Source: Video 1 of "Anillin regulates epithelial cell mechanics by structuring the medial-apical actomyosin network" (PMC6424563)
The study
The authors use the surface epithelium (animal cap) of living gastrula-stage Xenopus laevis embryos to ask whether anillin, a scaffold protein that binds F-actin and myosin II, affects the mechanics of epithelial cells and tissue. They change anillin levels and use live imaging, laser cuts and stiffness measurements.

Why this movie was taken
It is a junction-cutting test. A two-photon laser cuts a small site in the centre of one junction between two cells, at time 0 s. Three panels side by side: control (left), anillin knockdown by morpholino (middle), anillin overexpression (right). All show E-cadherin-3xGFP (white), which marks cell-cell junctions. Single-plane confocal images; the printed clock runs from -9.1 s to 44.0 s. Scale bar 10 µm. Technical note: the knockdown sample drifts out of the focal plane, so its fading signal is not a biological change.

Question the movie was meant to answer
After a junction is cut, how do the vertices at its two ends and the neighbouring cell edges move, and does this depend on the anillin level?

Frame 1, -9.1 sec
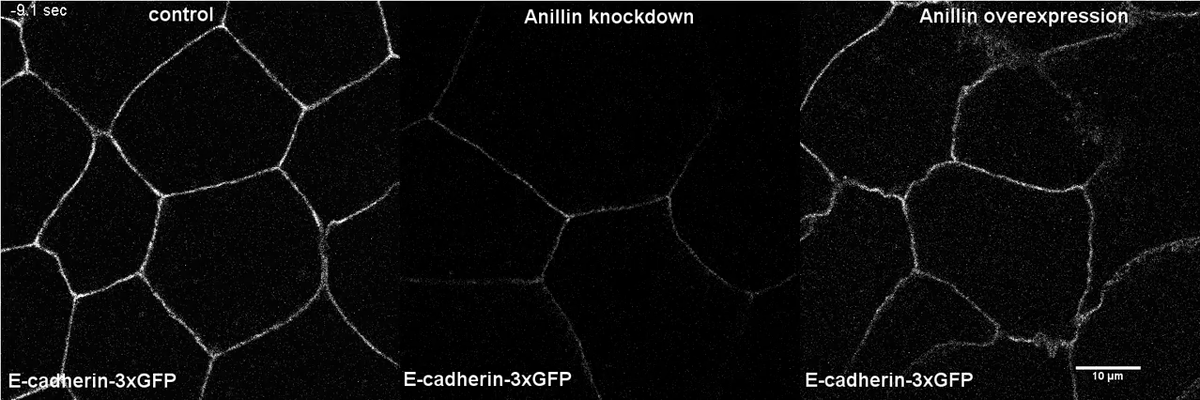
The frog embryo's surface epithelium is a sheet of cells held together by E-cadherin, which binds neighbour to neighbour and, through catenins, couples their actomyosin. From other work, two contractile systems load this sheet: actomyosin running along each junction, which pulls its end vertices together, and a medial-apical network spanning each cell top, which pulls junctions inward. Anillin binds F-actin and myosin II, so its level could shift the strength or balance of both. Cutting one junction removes its local tension. How fast and how far its vertices then separate reports the tension it carried, set against the viscous drag and stiffness around it, while movement of neighbouring edges shows how the load was shared.

Nine seconds before the cut, all three epithelia are intact, and E-cadherin outlines closed contacts meeting mostly at three-cell vertices. Control junctions are mostly straight or gently curved, as expected if tension along them is roughly balanced by pulling from the cells on either side. Knockdown junctions also look fairly smooth, but focal drift makes their weak E-cadherin signal uninformative. In the anillin-overexpressing cells several junctions ripple, especially along the central cell's lower edge, perhaps from slack or uneven pulling by the cell cortex. Shape alone cannot decide; the recoil will test it.

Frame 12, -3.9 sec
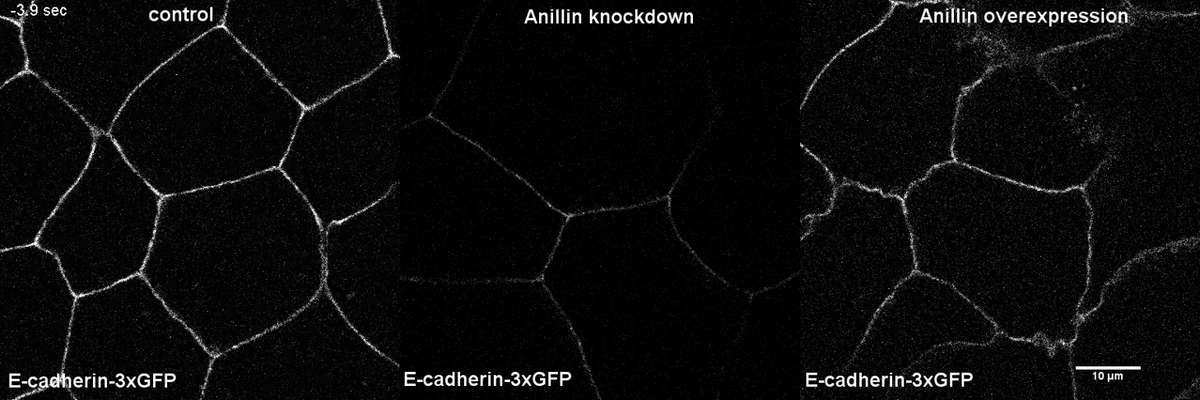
All three epithelia hold still over these five seconds, with the vertices of every cell staying where they were and no junction visibly shortening or lengthening. Stillness does not mean the junctions are slack. A vertex stays put when the pulls on it from its junctions and from the cell cortices cancel, whether those pulls are strong or weak, so this baseline cannot rank tension among the three anillin levels. It does show that spontaneous movement is negligible on this timescale, so rapid vertex separation after the cut could be attributed to released tension.

In the anillin-overexpressing cells, the ripples along the central cell's lower edge keep nearly the same shape. They are therefore a sustained feature rather than a passing flutter, probably excess junction length or uneven cortical pulling held in place, though E-cadherin alone cannot tell which.

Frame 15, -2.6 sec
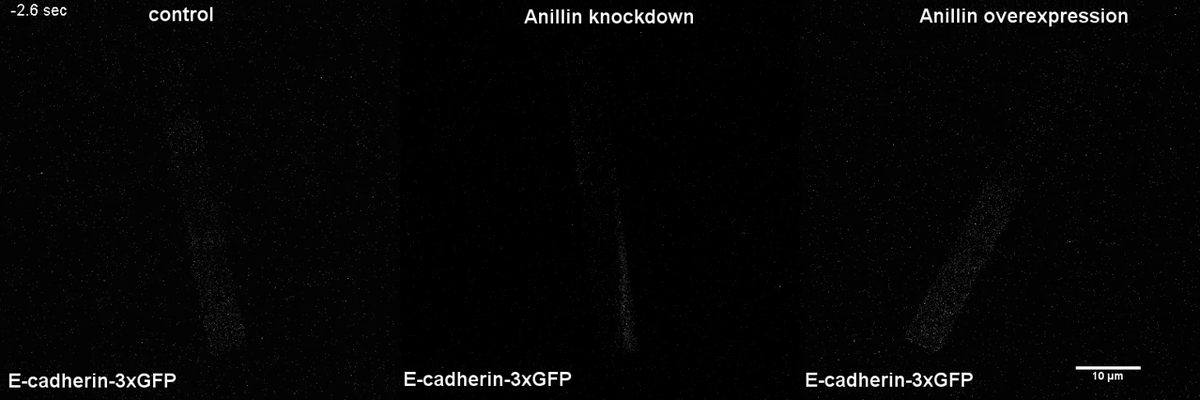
Nothing about the cells can be read from this moment. E-cadherin outlines are missing from all three epithelia at once, including junctions far from any cut site. Cells cannot strip cadherin from every contact in 1.3 seconds, and three separate embryos would not do so together, so this is an imaging gap, probably the switch to the cutting laser, and not junction loss.

In similar experiments, such a laser pulse destroys the cortical actomyosin and adhesion complexes at its focus, breaking the line of force between the two end vertices within a fraction of a second. Whether that has happened yet is not visible here. If the gap spans the cut, the fastest part of the recoil could be missed. The next clear frame must therefore be compared with the steady vertex positions at -3.9 seconds.

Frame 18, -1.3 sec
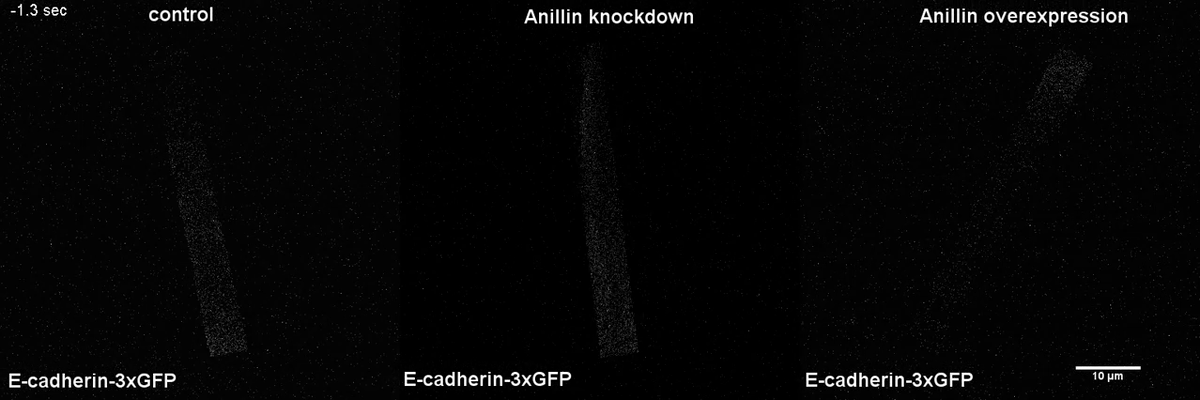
The cells remain unreadable: E-cadherin outlines are still missing from all three epithelia. The faint straight-edged bands change extent between frames in a way no junction or actomyosin cable could, and they are probably stray light or detector signal linked to the cutting step. They say nothing about anillin, adhesion or tension.

The length of the gap matters for the recoil test. In other epithelia, the end vertices of a cut junction usually move fastest in the first seconds, then slow as drag and elastic resistance from neighbouring cells use up the released force. If the cut falls within this gap, the first clear frame will show vertices already displaced, and the initial speed will be underestimated. The steady vertices up to -3.9 seconds still make a sound baseline, because cells that barely moved in five seconds are unlikely to shift much on their own here.

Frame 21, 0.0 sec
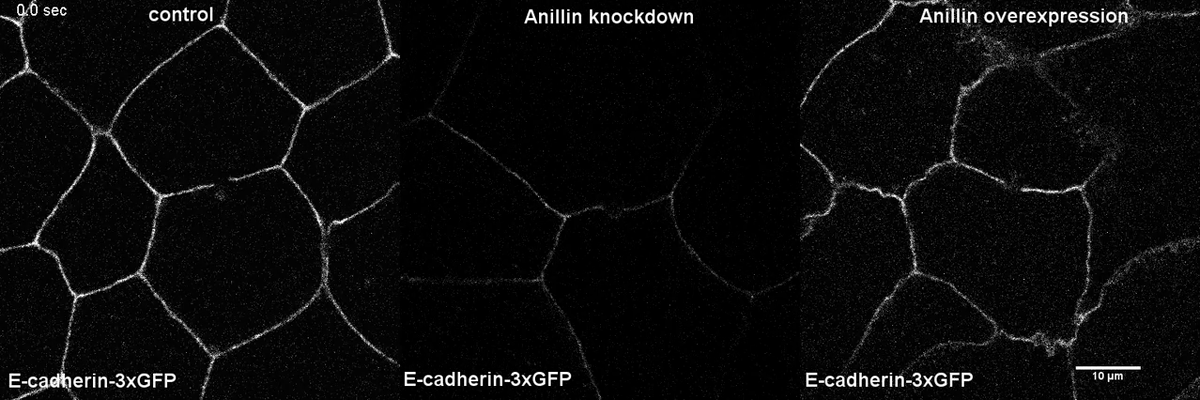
The laser has now interrupted one junction in each epithelium, and recoil has already begun where anillin is reduced or normal. The knockdown end vertices are about 17.0 µm apart, against 16.1 µm at -3.9 s, and the control ones 19.3 µm against 18.8 µm, although neither changed by more than about 0.1 µm in the five seconds before. The overexpressing vertices have not separated (about 20 µm). So junctional tension was released within the imaging gap, more visibly in the knockdown, and some of the fastest movement went unseen.

The damage is confined to mid-junction: E-cadherin is missing from about 2 µm in control and overexpression, with the other outlines closed, while the weak knockdown signal shows a small dip. The pulse has probably cut the junctional actomyosin along with the adhesion complexes. Vertex movement rules out mere bleaching in knockdown and control; in overexpression the gap alone cannot. Drag and attached cortex still hold the stubs close to the cut. The overexpressing cells' lower edge stays rippled, so its shape does not depend on the cut junction being intact.

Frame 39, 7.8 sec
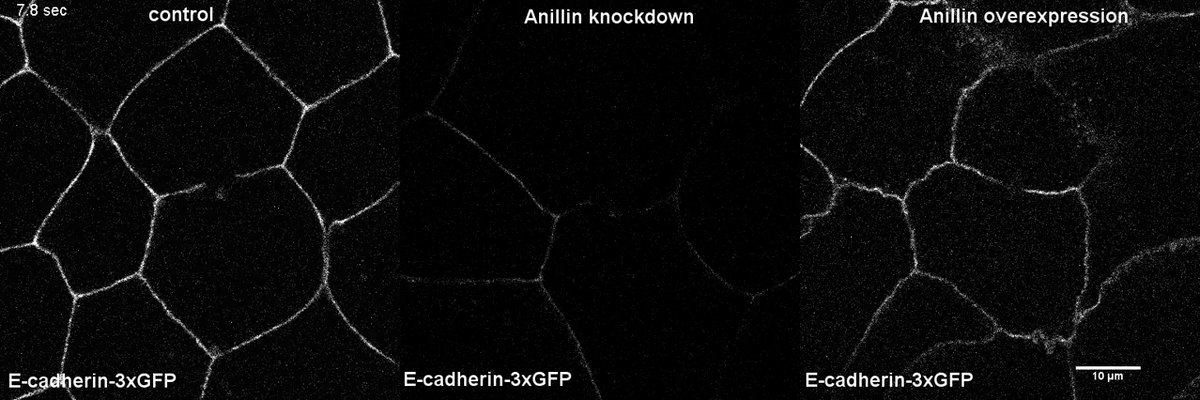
Tension keeps being released in the knockdown epithelium. The end vertices of its cut junction move apart throughout these eight seconds, by about 2 µm (roughly 17 to 19 µm), while junctions farther away shift much less. Movement in opposite directions argues against simple sample drift, although the dim right vertex is hard to place.

Control vertices separate by only about 0.7 µm, yet their E-cadherin gap widens to 4–5 µm because both stubs shorten or lose signal. In anillin-overexpressing cells the vertices instead come about 0.4 µm closer, mainly because the right one moves toward the cut, and the lower edge of the central cell also shifts inward by about 0.5 µm. These cells are therefore drawing in slightly rather than opening, perhaps pulled by their cortices, though a small focal change could contribute.

Larger recoil without normal anillin need not mean stronger junctional actomyosin. A weaker medial-apical network would also resist recoil less, while extra anillin might reinforce it and hold vertices in place. Low tension along the rippled, possibly slack overexpressing junctions could also explain their lack of recoil, and one cut per condition cannot decide.

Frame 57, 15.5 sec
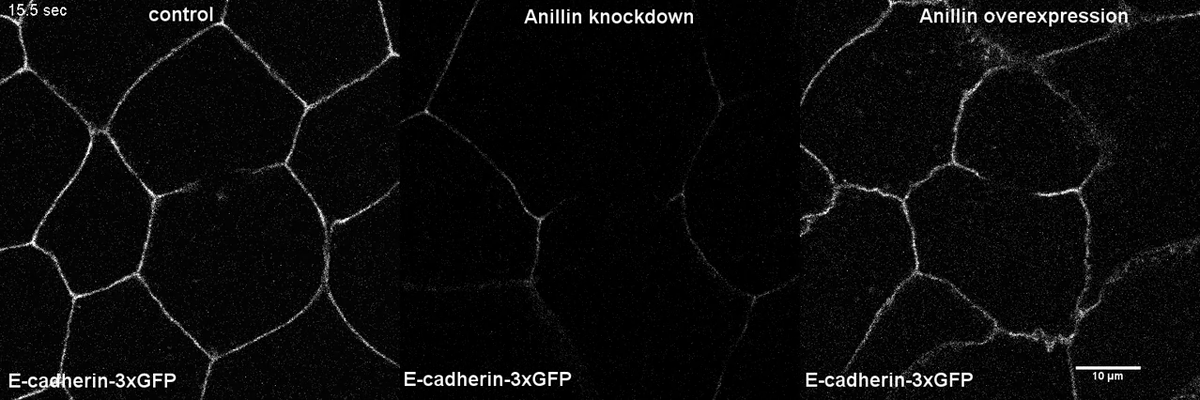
The knockdown epithelium keeps recoiling and, instead of slowing, speeds up. Its end vertices go from about 19 to 22.5 µm apart, mostly after 10 s. The left vertex does most of this (about 2.5 µm), carrying the lower end of its adjoining junction partway with it, so neighbouring junctions probably pull it outward. The right vertex also moves outward by about 1 µm, supporting true separation over one-way drift. A simple elastic recoil should decelerate; the late surge may mean remaining cortex or adhesion tore gradually, though the focal plane shifts near 9 s, as the sharper right-hand contacts show, and could distort the timing.

Control vertices gain about 0.8 µm, slightly more than in the previous eight seconds. In the overexpressing cells the vertices stay put, yet the E-cadherin gap widens to 7–8 µm as both stubs shorten. The central cell stays drawn in, its right side now about 1 µm shorter than before the cut. The broken junction is therefore retracting, dipping out of focus or losing cadherin locally, while something else holds or pulls in its ends. An anillin-reinforced medial-apical network is a plausible candidate, but low junctional tension still fits too.

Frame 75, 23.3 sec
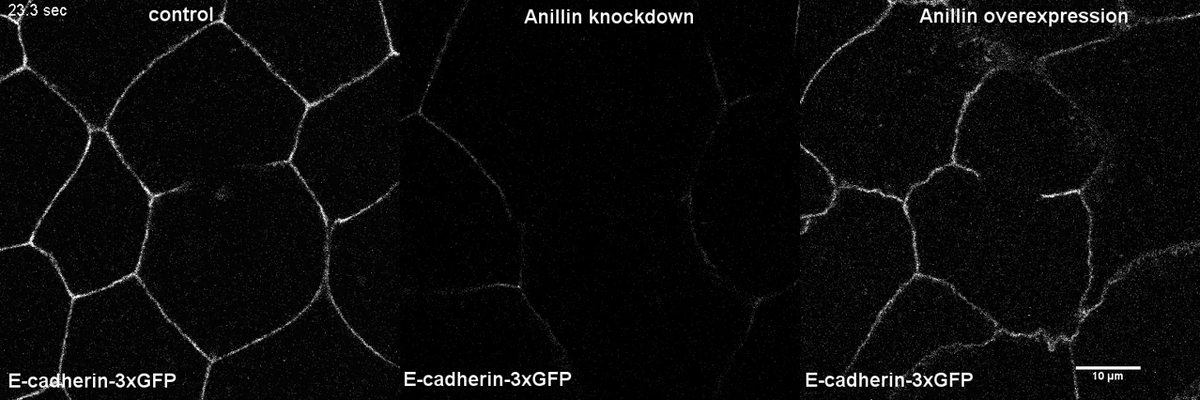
The knockdown epithelium is still opening, at about the same rate: its end vertices go from roughly 22.5 to 26.5 µm apart. The left vertex again does most of it (nearly 3 µm), while the next vertex below it moves outward by a little over half as much and those farther out by about 1 µm or less. At the left vertex, the two remaining junctions straighten toward one smooth curve, as expected if both pull along their length once the third no longer opposes them. Movement shrinking with distance suggests whole cells are drawn outward, although fading leaves both vertices hard to place.

Control vertices now separate more clearly, by about 1 µm, and both stubs shorten, the right one fading to a faint tail, so control junctions also carried tension, released slowly.

In overexpressing cells the stubs retract and the left one hooks, widening the E-cadherin gap to about 10 µm, yet the vertices barely move. Because the gap grows without vertex recoil, the cut did not simply fail; surrounding cortex, probably medial-apical actomyosin, may be bearing the load, or junctional tension was low.

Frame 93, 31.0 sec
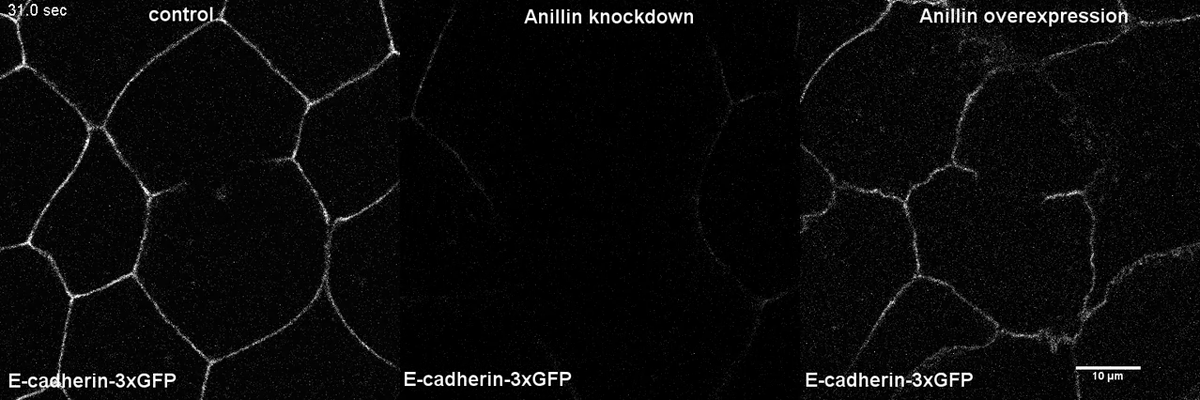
The knockdown epithelium keeps opening. Its right cell edge moves outward by a little over 1 µm and the left edge by about 3 µm. On the left the displacement still fades with distance, the next vertex out shifting by about 1 µm, but on the right the whole side moves almost together, so there the neighbours are carried outward as a unit. The left vertex has become too dim to place, and tilted contacts leaving focus could shift the outlines, so these distances are approximate.

Control vertices separate by about another 1 µm. Thirty seconds on, neither recoil is levelling off as a simple elastic release would. The neighbours may still be pulling, perhaps because wounding raised their contractility: in other wounded *Xenopus* gastrulae, waves of calcium and apical F-actin spread into neighbouring cells (PMC10918254). Alternatively, intact cortex may be yielding slowly.

In anillin-overexpressing cells the vertices hold and the gap widens by only about 1 µm. With both stubs nearly settled and the left one still hooked, little pull seems to remain along the broken junction, and surrounding cortex probably holds the vertices, though low initial tension still fits.

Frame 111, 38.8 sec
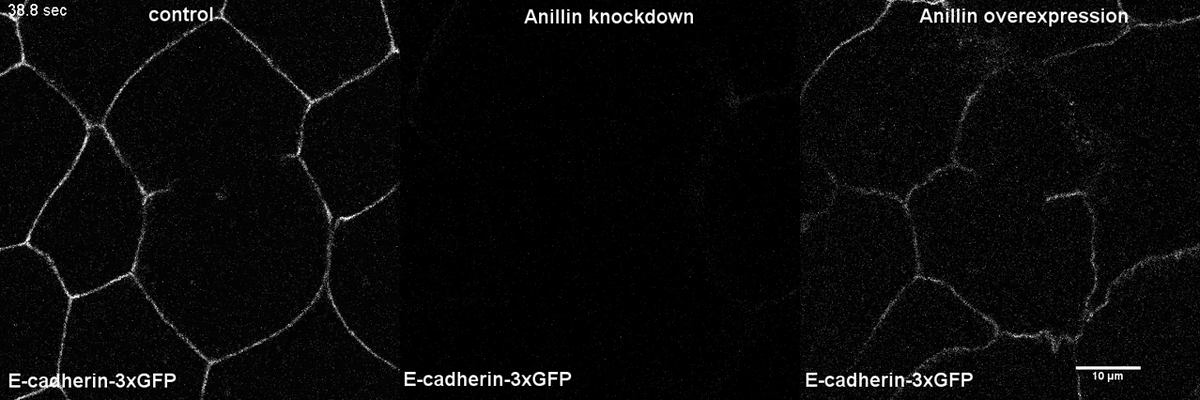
The control epithelium is still giving way and has not begun to slow. The end vertices of its cut junction part by a little over 1 µm more (about 22.5 to 24 µm), each moving outward, while vertices one junction away shift about 0.4 µm. The neighbours therefore still draw the ends apart and share the displacement. Both E-cadherin stubs shorten, the right one mostly within the first few seconds, widening the gap to roughly 17 µm. That outpaces vertex motion, so the broken ends are probably contracting along their own length or dipping below the imaged plane.

In anillin-overexpressing cells the vertices and right stub hold their places. Their E-cadherin dims even at contacts far from the cut, while the right stub stays bright, so a slight focal tilt is likelier than adhesion loss. Continued control yielding beside this fixed state fits an anillin-reinforced cortex, though low initial tension remains possible.

Knockdown outlines have nearly vanished through drift, but the faint right edge moves outward only about 0.5 µm more, by 35 s, and then holds. Recoil on that side may therefore be ending; the left side can no longer be judged.

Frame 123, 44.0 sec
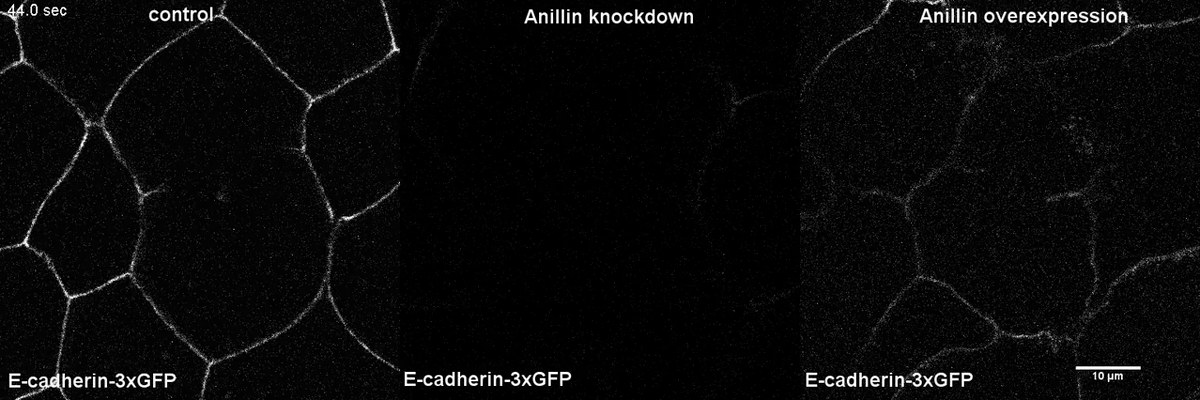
The control epithelium is still yielding, now at its fastest: the end vertices of its cut junction part by about another 1.4 µm in five seconds, to roughly 25 µm from about 19 at the cut. The right vertex moves most, and the inward kink there flattens as its two remaining junctions come closer to one line. That fits junctions under tension straightening once the broken one stops opposing them, as seen earlier at the knockdown's left vertex.

In the anillin-overexpressing cells, E-cadherin fades everywhere and partly returns within three seconds, which supports focal movement over adhesion loss. The vertices are still about 20 µm apart, and the right stub and rippled edge persist, while the left stub is barely detectable.

The knockdown's right side remains faintly visible and stays where it was, so those contacts survive and have stopped moving outward, but the full vertex separation cannot be measured.

Vertex separation thus ranks knockdown, control, overexpression. Anillin probably strengthens the medial-apical network, which then bears load the junction would otherwise carry, but single cuts cannot exclude lower junctional tension.

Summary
The frog epithelium holds its shape through balanced pulls from junctional and medial-apical actomyosin, with E-cadherin coupling neighbouring cells. From -9.1 to -3.9 s all three epithelia were nearly still. E-cadherin was unreadable at -2.6 and -1.3 s. At 0 s small breaks appeared, and vertices had already parted by about 0.9 µm in knockdown and 0.5 µm in control, but not in overexpression.

Control end vertices went from about 19 µm apart to 20 (7.8 s), 23 (31.0 s) and 25 (44.0 s). Neighbouring edges followed less, so surrounding cells shared the displacement. Knockdown vertices went from about 16 to 19 µm by 7.8 s and 26.5 by 23.3 s, with the cell edges roughly 30 apart by 31.0 s; the right edge stopped near 35 s while the left faded. Overexpressing vertices stayed near 20 µm, dipping slightly below early on, while both stubs retracted and the left one hooked.

Excess anillin probably reinforces the medial-apical network, letting it hold vertices after the junction breaks. Its loss probably leaves more load on junctions. Neither network was labelled here, although another movie of this study shows dense F-actin bundles across the tops of overexpressing cells.

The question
After the cut, end vertices move apart and adjoining edges follow, mostly with displacement fading over distance. Separation ranks knockdown, then control, then overexpression, which shows essentially none. Frames -9.1, 7.8 and 23.3 s show this best; 44.0 s extends it for control and overexpression.

The movie answers the question partly. The motion is clear in control and overexpression, and the knockdown's early recoil is readable, but its later distances are approximate because of focal drift. One cut per condition cannot establish anillin dependence. Recoil alone cannot separate junctional tension from cortical resistance, and the imaging gap hides the start of the recoil.

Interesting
1. Control cells on both sides of the cut spread in several directions: by 44.0 s their outer vertices have moved outward by about 1–2 µm, including across the cut junction's axis, whereas the overexpressing pair narrows by about 1 µm. The cut may weaken the control's medial-apical network, while an anillin-rich one contracts. Moderately sure, since a focal change could contribute, and the study describes recoil across the cut axis in another overexpressing embryo. Test by imaging labelled F-actin and myosin II, and by cutting the medial cortex alone.

2. Control recoil is faster late (nearly 3 µm from 31.0 to 44.0 s) than in the first eight seconds after the cut, and a vehicle-treated control in another movie of this study also speeds up. Neighbours may become more contractile, as calcium and apical F-actin waves in other wounded gastrulae suggest (PMC10918254), or remaining cortex may yield. Fairly sure of the motion, unsure of the cause. Test with calcium and active-RhoA reporters, ROCK inhibition and longer imaging.

3. Overexpressing stubs shorten and one hooks while their vertices hold, so stub retraction and vertex recoil can separate. Medial cortex may anchor the vertices; low tension or stubs leaving focus also fit. Moderately sure. Test with z-stacks, and by cutting medial cortex beside a broken junction: anchored vertices should then move.

